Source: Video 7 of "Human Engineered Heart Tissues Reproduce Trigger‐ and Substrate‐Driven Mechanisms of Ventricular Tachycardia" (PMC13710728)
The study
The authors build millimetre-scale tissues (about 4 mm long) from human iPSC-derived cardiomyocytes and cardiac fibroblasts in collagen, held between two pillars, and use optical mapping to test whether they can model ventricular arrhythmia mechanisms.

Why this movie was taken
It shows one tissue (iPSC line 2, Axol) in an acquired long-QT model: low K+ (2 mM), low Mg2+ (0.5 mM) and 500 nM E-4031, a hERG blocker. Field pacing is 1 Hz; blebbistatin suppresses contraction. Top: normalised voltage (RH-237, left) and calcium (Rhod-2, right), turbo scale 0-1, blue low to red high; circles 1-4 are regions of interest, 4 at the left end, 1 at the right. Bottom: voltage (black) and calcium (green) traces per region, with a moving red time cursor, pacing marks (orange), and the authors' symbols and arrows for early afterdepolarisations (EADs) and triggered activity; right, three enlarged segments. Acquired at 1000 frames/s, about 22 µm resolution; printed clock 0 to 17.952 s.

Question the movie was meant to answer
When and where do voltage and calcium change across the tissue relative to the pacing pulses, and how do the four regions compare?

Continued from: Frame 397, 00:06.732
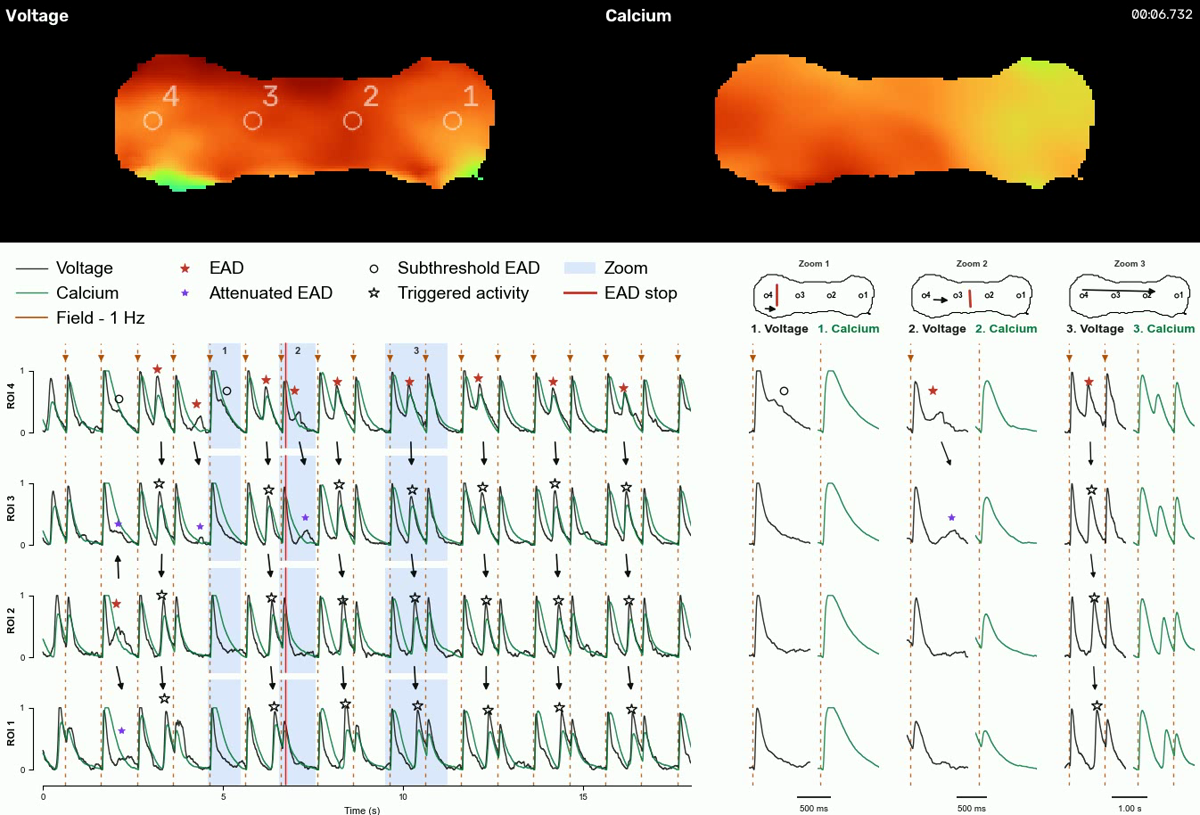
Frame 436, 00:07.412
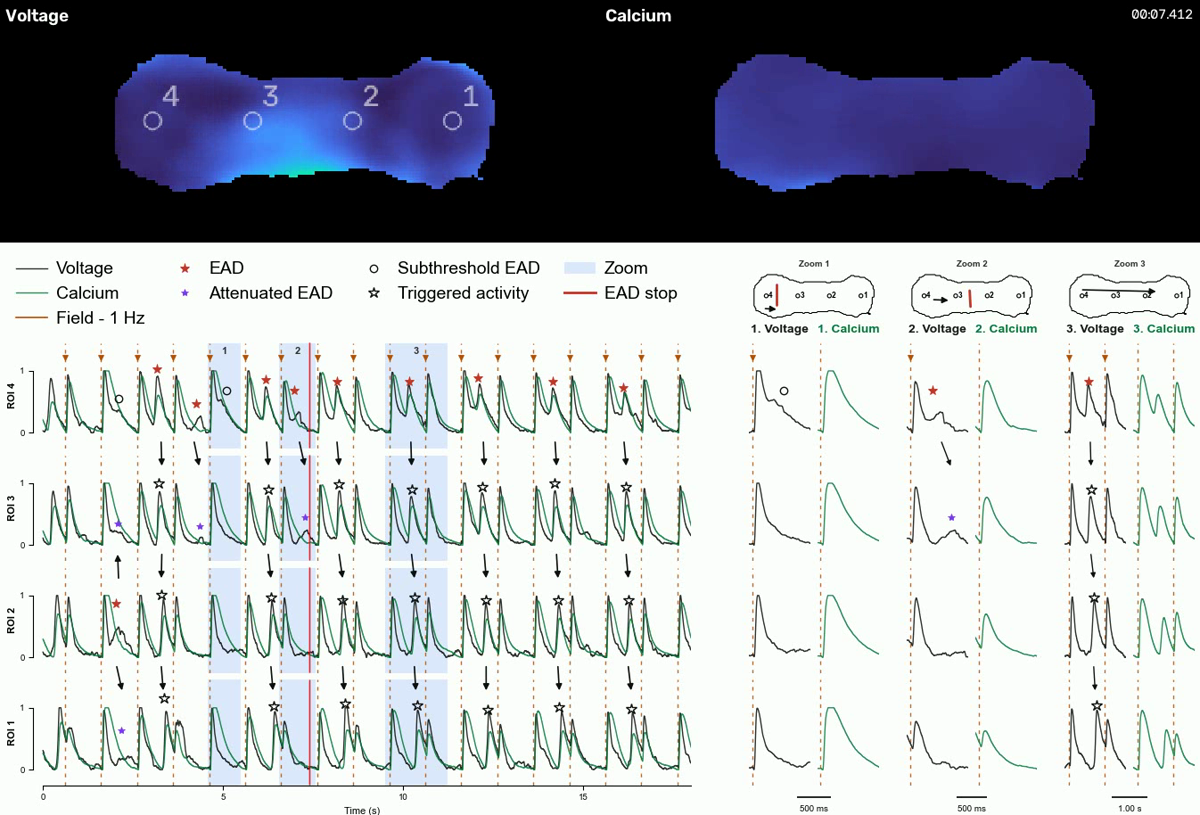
The region 4 end fires another EAD, but this one decays partway along the tissue. At 6.834 s a small focus in the corner beyond region 4 is near maximal voltage while the rest repolarises. It shrinks by 6.936 s, then extends along the edge, passing beside region 3 at 7.276 s and fading between regions 3 and 2 by 7.412 s. It moves at roughly 0.5 cm/s, about half the speed of the captured beats, and no second propagated Rhod-2 transient follows, so it is probably sustained by a weakening inward current that is increasingly drained into neighbours.

The preceding paced beat followed a triggered beat closely, as it did before the failed EAD at 4.1 s. Incomplete sodium and L-type channel recovery may therefore have limited both. A long preceding interval is not sufficient for capture, though, since the EAD after the 1.6 s pulse failed.

The calcium minimum again tracks the focus, consistent with bleed-through. Rhod-2's slight late rise beside region 4 could be delayed local calcium entry or release, or that artefact subsiding.

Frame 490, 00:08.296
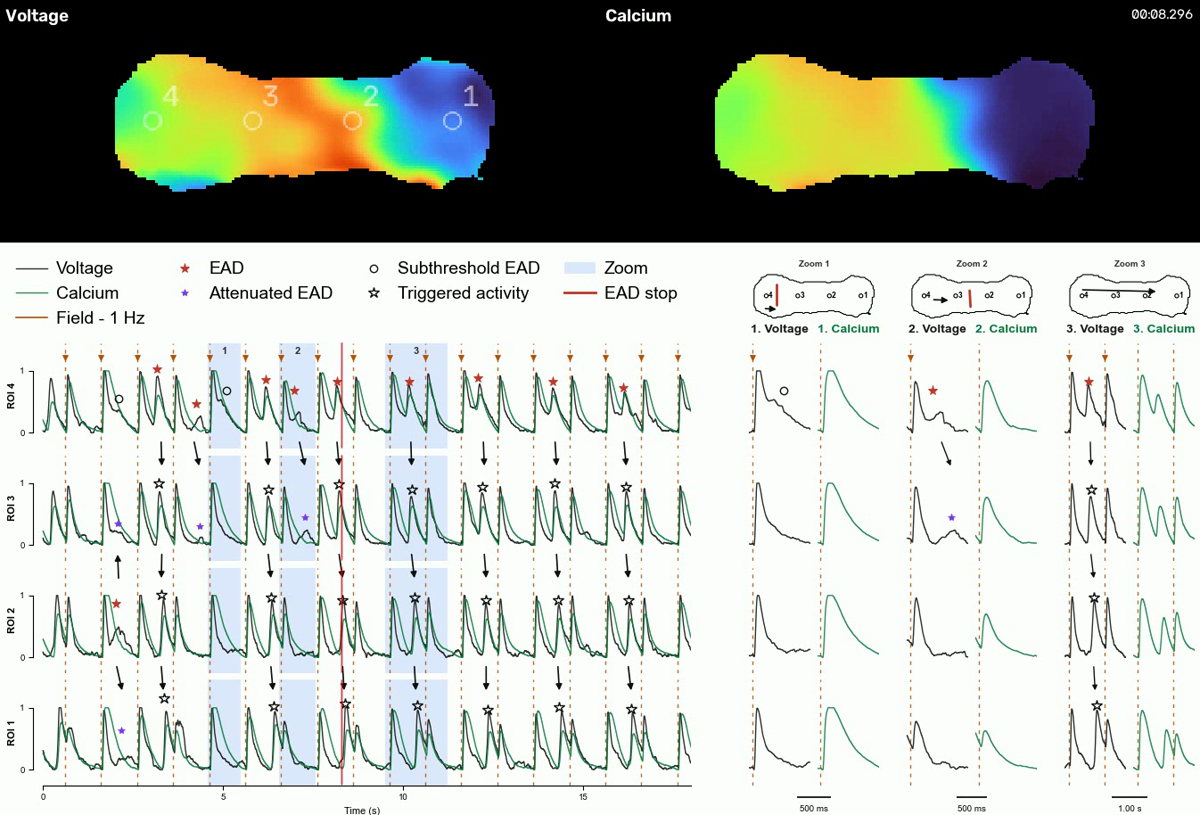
The region 4 end launches another triggered beat, this time after the rest of the tissue has recovered well. Voltage and calcium are near their minima at 7.548 s, and the pulse near 7.6 s excites the whole tissue. That fits the idea that recovery permits capture, although the subthreshold EAD after the 4.6 s pulse shows it is not sufficient.

The most intensely depolarised cells do not start the beat. At 7.854 s two edge foci, between regions 4 and 3 and between regions 2 and 1, stay strongly depolarised. The first fades to a weak residue by 8.024 s; the second weakens but persists until the wave arrives. Instead, the broader, weaker depolarisation beyond region 4 persists at 8.024 s and fires by 8.126 s. Source size may matter more than peak voltage, but the stronger focus carries unusually low calcium, so part of its signal could be bleed-through or edge movement. Calcium is slightly higher beyond region 4 at 8.024 s, so a calcium-driven contribution remains possible.

The front nears region 1 by 8.296 s, at about 1.3 cm/s with Rhod-2 behind it. It leads along the edge where the second focus lingers, perhaps because those cells are already closer to threshold.

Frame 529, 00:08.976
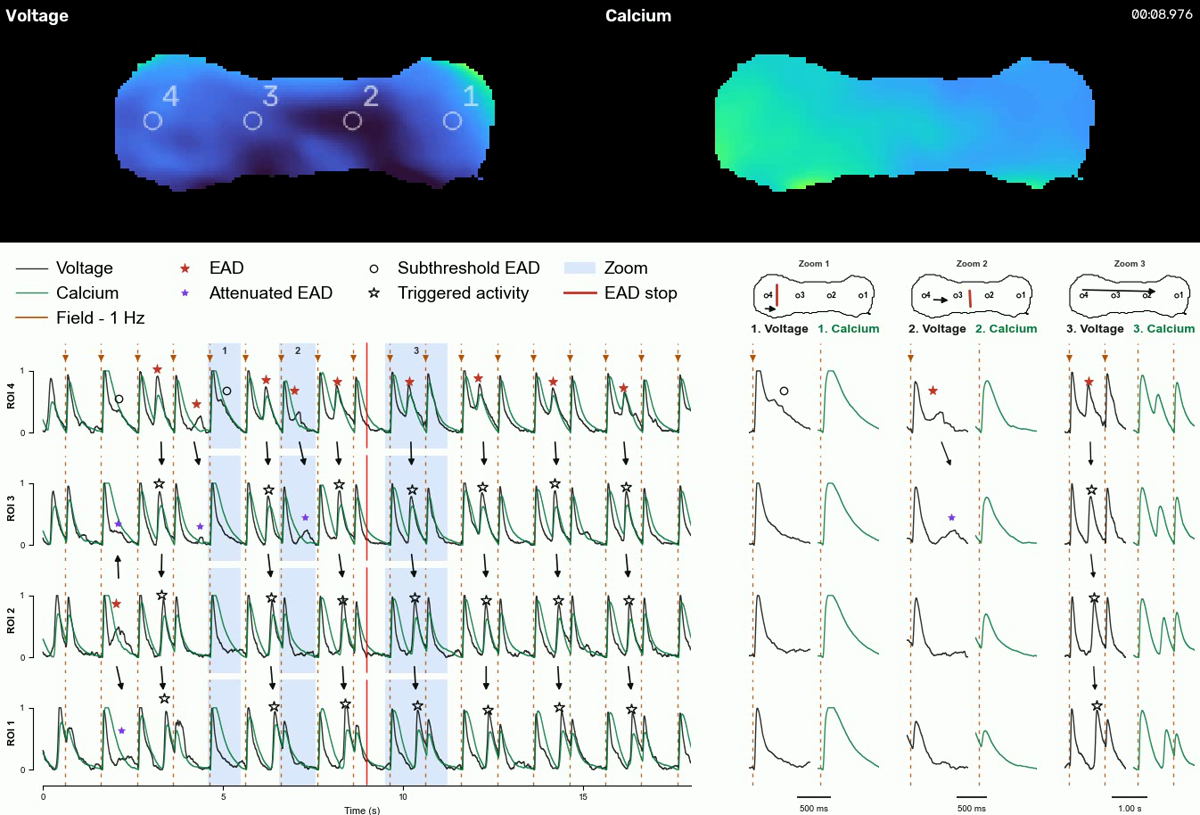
The triggered beat finishes crossing the tissue, and the paced beat after it is brief at region 4 and produces no EAD by 8.976 s. Region 1 reaches maximal voltage at 8.432 s with its own Rhod-2 transient, confirming full capture. Meanwhile, cells in the corner beyond region 4 become slightly more depolarised as their neighbours repolarise, but this subsides by 8.636 s, probably because the current is too small to re-excite cells that have just fired.

The pulse near 8.6 s finds region 1 still partly depolarised and calcium-loaded, whereas region 4 has largely recovered. At 8.772 s Rhod-2 is highest at region 4. Region 1 adds only about a third as much calcium as region 4 to what it already holds, as expected if its entry and release pathways have had little time to recover.

Voltage is low almost everywhere by 8.874 s. Region 4 drops below 40% of its range about 0.14 s after its upstroke, against roughly 0.2 s after the rested 7.6 s pulse, whereas the other regions change little. A shorter action potential at the usual source would leave less time for L-type reactivation. Since similarly timed pulses at 3.6 and 6.6 s did precede EADs, a short interval alone does not suppress them.

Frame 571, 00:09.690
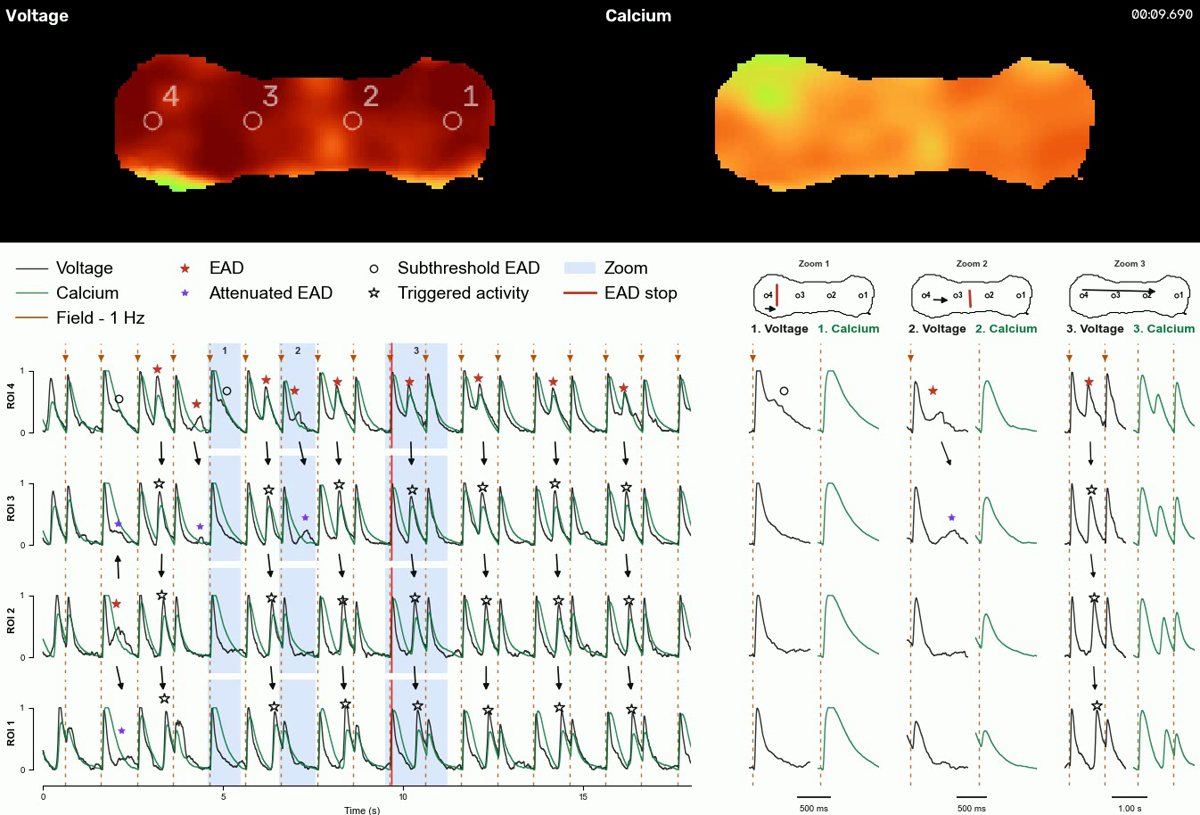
The tissue rests without an EAD, then meets the next pulse fully recovered. After the brief paced action potential, voltage stays low in all four regions until the pulse near 9.6 s, apart from faint, fleeting patches at the edges. Rhod-2 falls to its minimum everywhere by 9.588 s, as SERCA and sodium-calcium exchange presumably clear the cytosol, and the excess at the region 4 end evens out. That end, source of most triggered beats, does not fire spontaneously during this pause, which weakens simple automaticity as their cause and favours dependence on a prolonged preceding action potential.

By 9.690 s the pulse has depolarised all four regions almost together, with calcium still rising. Cells between regions 3 and 2 lag in both signals, which simple dye bleed-through would not predict. Calcium also lags in the corner beyond region 4, while the opposite edge is less depolarised, as before the captured EAD near 3.2 s. The traces mark another EAD with full capture next.

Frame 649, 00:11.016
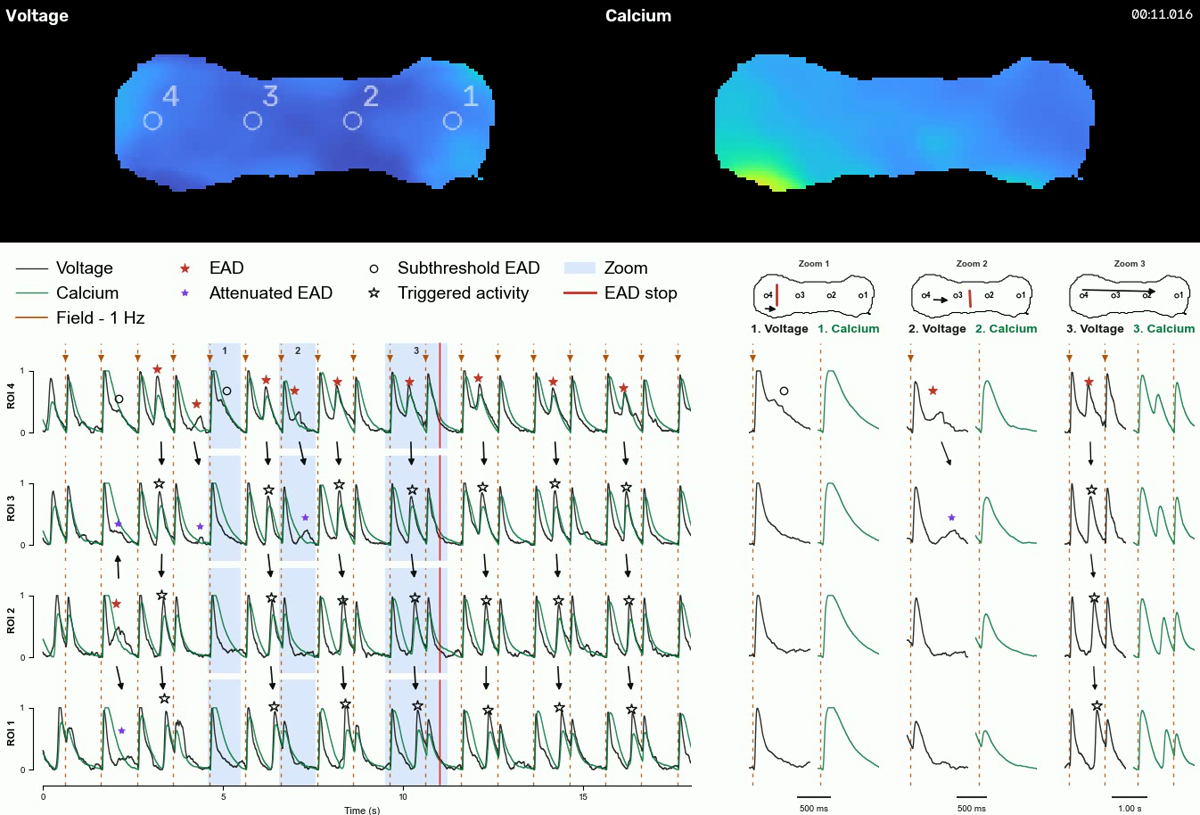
The tissue repeats the previous two-second pattern: a rested paced beat gives an EAD that captures everything, then a closely following paced beat gives no propagated EAD by 11.016 s. By 9.928 s the region 4 end and some edges near region 1 stay partly depolarised, but only the region 4 end fires, by 10.132 s. It held no clear calcium excess beforehand, which favours reactivated L-type current without proving it. The front nears region 1 by 10.336 s, at about 1.3 cm/s, with Rhod-2 rising behind it.

Just before the next pulse, while region 1 is still depolarised and calcium-loaded, cells at the edge beside region 4 jump to maximal voltage between 10.574 and 10.608 s. This focus resembles the one near 4.1 s. The pulse near 10.6 s then excites the whole tissue; the focus stays near maximum at 10.812 s, prolongs region 4's action potential and drifts toward region 3, but fades by about 10.98 s without starting a wave, probably because too few cells are involved and neighbours have just fired.

Rhod-2 at that edge collapses as voltage jumps, and is the highest in the tissue once voltage is low again at 11.016 s. Such mirrored changes suggest bleed-through or local movement rather than calcium cycling.

The alternation may sustain itself if a triggered beat makes the next paced beat less prone to capture and the pause then restores the source.

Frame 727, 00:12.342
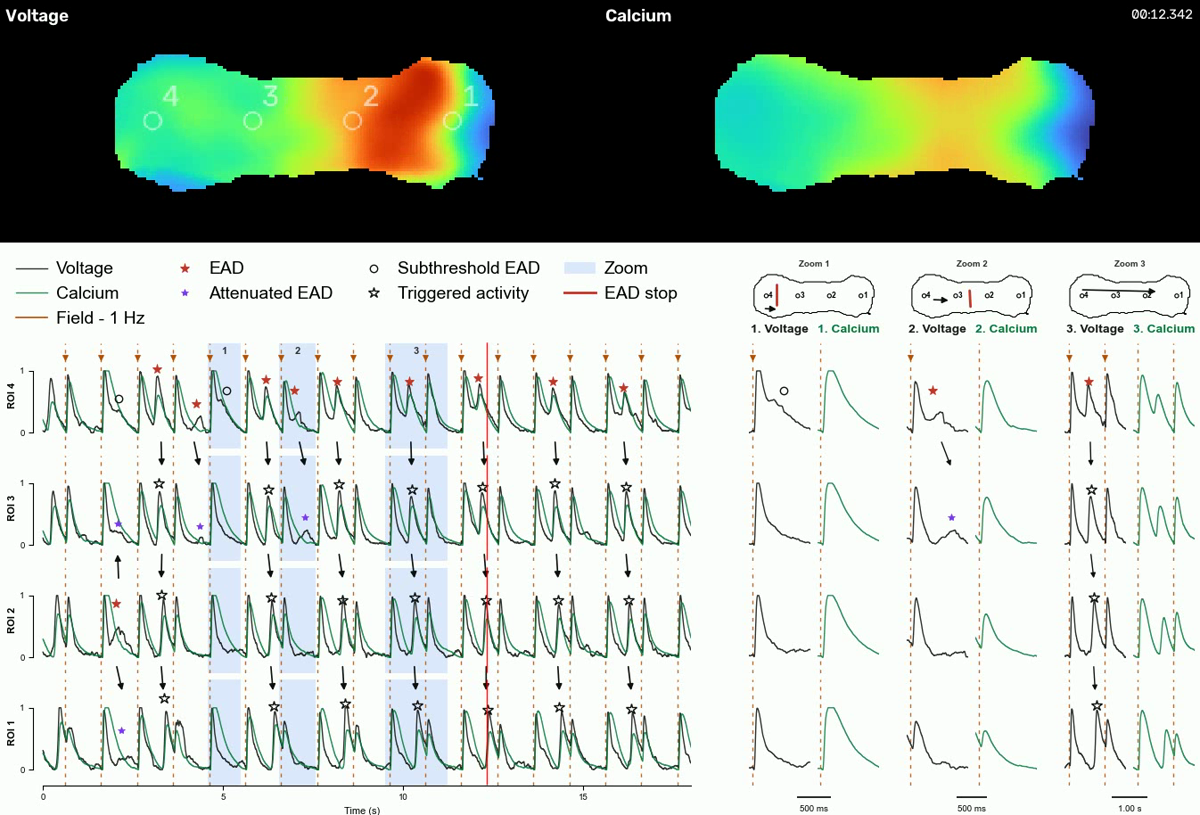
The alternating pattern continues: after a pause without a propagated EAD, the tissue fires another paced beat followed by an EAD that spreads throughout. During the pause, cells along the edge between regions 2 and 1 depolarise slowly from about 11.29 s, over 0.6 s after the pulse, having been repolarised at 11.220 s. Such a late take-off fits automaticity or a delayed afterdepolarisation better than an EAD, so low repolarisation reserve may not be the only reason this site is excitable. Rhod-2 is near its minimum, with no visible local rise to explain it. As this focus subsides by 11.628 s, a second appears along the same edge near region 3.

The pulse excites all four regions by 11.696 s. Cells at the second focus then stay near maximum to about 11.8 s and outlast both ends by about 0.1 s, but start no wave. Their calcium is modestly reduced, again mirroring voltage.

By 11.900 s voltage is falling, with region 4 lagging behind region 1. The region 4 end stops repolarising at about 40% of its range and fires by 12.070 s, away from its less depolarised lower edge. Calcium there is only slightly above that at the other end just beforehand, so reactivated L-type current remains likely without excluding a calcium-driven contribution. By 12.342 s the front is arriving at region 1 at about 1.2 cm/s, with Rhod-2 following.

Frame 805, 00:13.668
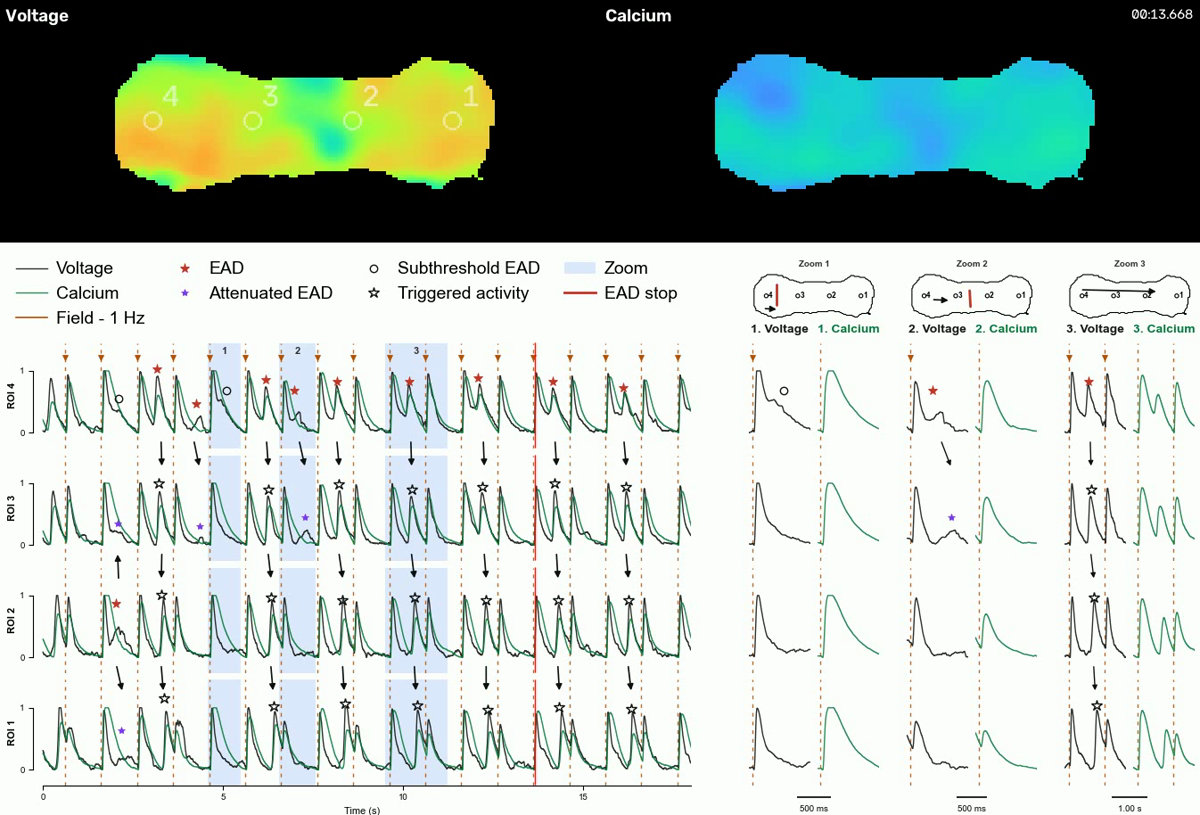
The tissue again skips an EAD after a closely following paced beat, then meets the next pulse recovered. At 12.580 s region 1 is still partly depolarised and calcium-loaded from the triggered beat. By 12.784 s the pulse has produced a Rhod-2 peak graded from region 4 down to region 1, fitting incomplete recovery there. Depolarisation lingers beyond region 4 at 12.988 s but recruits no neighbours, again probably too little current.

Edge cells near region 1 then depolarise at 13.226 s, and cells beside region 4 at 13.464 s; neither spreads. Without a matching calcium rise, small automatic or afterdepolarising groups are possible, but weak edge signal could mimic them.

By 13.668 s the new pulse excites all four regions while calcium is still rising. Cells between regions 3 and 2 lag in both signals, as at 9.690 s. This repeat suggests a lasting local property: perhaps the field depolarises the ends best, leaving the middle to be reached by conduction.

